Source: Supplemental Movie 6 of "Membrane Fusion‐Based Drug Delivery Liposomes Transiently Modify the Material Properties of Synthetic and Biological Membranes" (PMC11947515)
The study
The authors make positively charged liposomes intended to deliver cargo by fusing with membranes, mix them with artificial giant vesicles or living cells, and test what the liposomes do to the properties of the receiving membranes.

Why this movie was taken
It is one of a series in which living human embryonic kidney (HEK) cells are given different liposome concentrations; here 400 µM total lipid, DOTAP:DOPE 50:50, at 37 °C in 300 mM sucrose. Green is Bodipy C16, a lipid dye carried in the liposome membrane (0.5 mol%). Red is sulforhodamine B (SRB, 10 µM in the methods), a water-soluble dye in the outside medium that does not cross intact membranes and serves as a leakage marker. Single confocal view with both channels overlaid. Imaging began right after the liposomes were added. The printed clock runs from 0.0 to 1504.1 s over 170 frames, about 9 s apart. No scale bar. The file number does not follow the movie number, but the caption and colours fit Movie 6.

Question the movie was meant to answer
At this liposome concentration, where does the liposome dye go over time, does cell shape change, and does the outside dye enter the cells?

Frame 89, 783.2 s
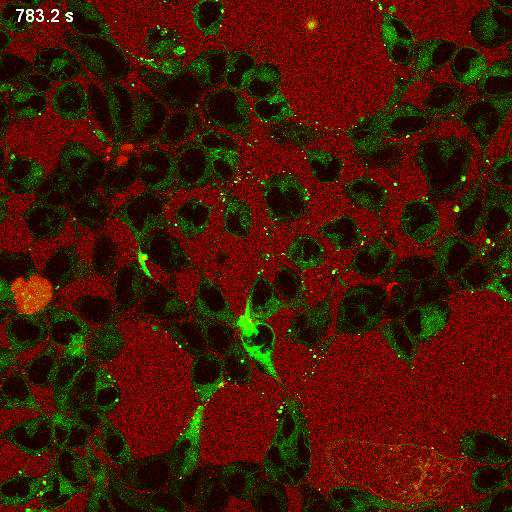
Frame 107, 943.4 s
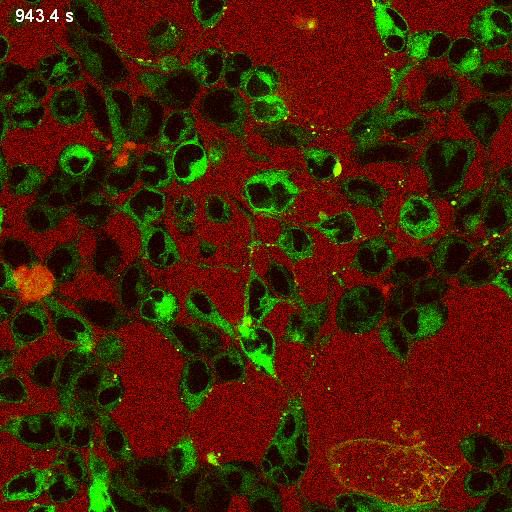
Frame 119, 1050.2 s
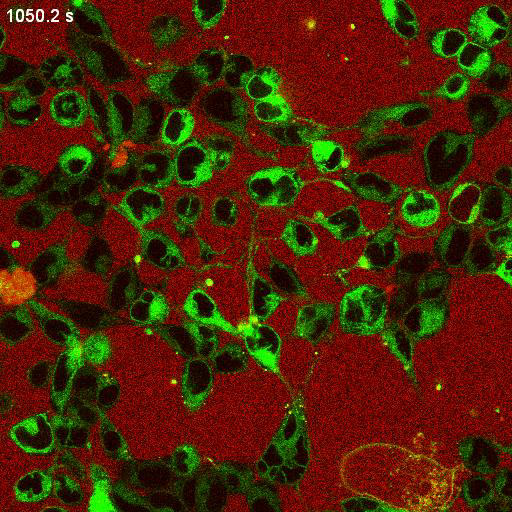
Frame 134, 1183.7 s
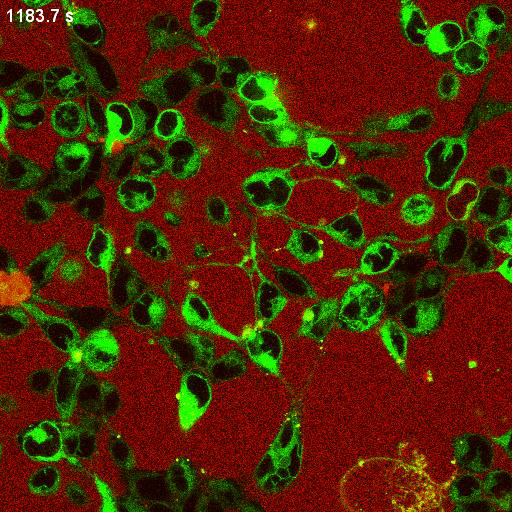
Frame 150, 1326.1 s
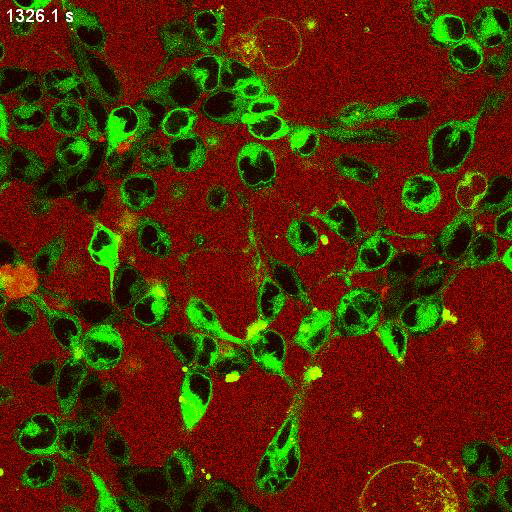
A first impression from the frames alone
One cell loses its barrier within one frame interval, with simultaneous nuclear expansion. Frames: the cell loads by about 961 s and stays SRB-dark until 997 s. At 1006 s SRB is inside and the lobed nucleus has become a larger smooth oval; SRB then climbs slowly and the rim becomes two-dye. Similarly bright neighbours stay sealed. Inference: a sudden limited rupture with water inflow, decided by something other than lipid load alone, such as tension or repair capacity. The authors' caption reports no permeable cells, so this is an exception to that reading.

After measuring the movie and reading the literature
One leaking cell's nucleus suddenly becomes larger
In one liposome-treated kidney cell the outside dye starts leaking in within about nine seconds while its squeezed nucleus more than doubles in visible area, although the movie's caption says no cell leaked.

Why the nucleus enlarges cannot be settled here: there is no chromatin, ion or tension marker, no z-stack and no change of medium. What can be seen concerns one cell.

That HEK cell, near the right edge of Movie 6, loses its barrier abruptly. It fills with liposome dye over frames 107-110 and its bright cytoplasm dents the nucleus into two lobes. Until frame 113 its interior is as dark as in sealed cells. In frame 114 SRB reaches about 30% of the outside level, then 38%; it stays near 40% for over a minute and reaches about 70% by frame 145, the last measured. The nuclear profile goes from 199 to 463 to 560 pixels, then shrinks and lobes again. Because the nucleus had been compressed from 301 pixels, the enlargement is 2.8-fold or 1.9-fold depending on the baseline. No field-wide step occurs at that frame, though roll of this cell alone cannot be excluded. Whole-cell swelling in the first frame is not secure: two thresholds give +5% and -4%. In frame 120 it is the only one of 33 dark interiors with intermediate filling.

One Movie 7 cell partly repeats this. Its lobed nucleus rounds over about 70 s, not one frame, while SRB filling is at most 16%; dye follows over about 16 minutes. Its area gain is uncertain because a green tongue overlies the nucleus beforehand. Another permeable cell there shows no sharp step.

My preferred reading, at about 45%, is that a limited defect exchanges ions and metabolites with salt-free sucrose and the nucleus swells. Isolated nuclei in low salt expand 2-5 fold in area, and a model predicts a higher nucleus/cell ratio when metabolites are lost. The later shrinkage while dye still rises speaks against it; elastic release of a squeezed nucleus is a serious rival at 30%. Tension or repair as the deciding factor is untested; 11 brighter green peaks exist, so brightness alone is a poor predictor, but green is uncalibrated.

The caption and text say no cell became permeable at 400 µM; this cell contradicts that. Yet Figure 5F plots about 7% permeable in one 400 µM sample, and 5G shows three raised 400 µM cells, one partly filled. So the leakage is in the paper's plot. I found no nuclear change or entry time course in what I read; supplementary images could not be viewed. Nuclear swelling in necrosis and low salt is known. What remains new is timing in one cell, with one partial repeat.

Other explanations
(a) Elastic release, about 30%: the bright cytoplasm dents the nucleus (301 to 199 px over frames 109-113) and lets it spring back when it leaks. Fits the denting and fall in cytoplasmic green; does not by itself explain exceeding the frame-109 area 1.9x, unless the plane also changed. (b) First reader's rupture with water inflow and whole-cell swelling, about 15%: outline grows by frames 115-117, but the first-frame change has opposite signs at two thresholds. (c) Roll or z-shift of this cell alone, about 8%: cannot be excluded without z-stacks; argued against by SRB that persists and rises for over 30 frames inside a closed rim. (d) SRB above or below, or a previously dead cell, about 2%: it is SRB-dark in frames 109-113. (e) 'Tension or repair, not lipid load, decides': untested. At frame 112, 11 smoothed green peaks exceed this cell's 140 and the frame-120 survey found 2 SRB-dark interiors with rings at least as bright, which speaks against displayed brightness alone; but peaks may be clumps and green is uncalibrated.

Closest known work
Nearest opened: PMC8933507, isolated nuclei in low salt/EDTA expand 2-5x in cross-section, reversibly; same kind of size change, but no plasma-membrane event. PMC10266764 (opened): theory predicting higher nucleus/cell ratio on metabolite depletion. PMC11947515, source (opened): plots leakage, not nuclear change. PMC6669649 (opened): DOTAP liposome fusion with CHO cells at varied osmolality; no nuclear swelling in passages read. Search abstracts only: PMC4629133, necrosis has membrane rupture with nuclear and cellular swelling; PMC9410708, osmotic control of nuclear size in fission yeast. Left as new: only the timing, in one cell, of partial dye entry together with nuclear enlargement after cationic liposome loading.

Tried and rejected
Whole-cell tracking by green threshold lost the cell when the rim opened; the closed-rim replacement depends on threshold. First medium box contaminated by cells, replaced in a check. Duplicate frames, field drift and bleed-through rejected as causes. Movie 5 cells rejected as repeats because of the focus jump. Movie 6 lower-right ghost and left orange cell not counted: already permeable early. Searches 29 and 36 gave no direct match. Not done: a hand-outlined nuclear area for the Movie 7 cell, or a full census of entry events in Movie 7.

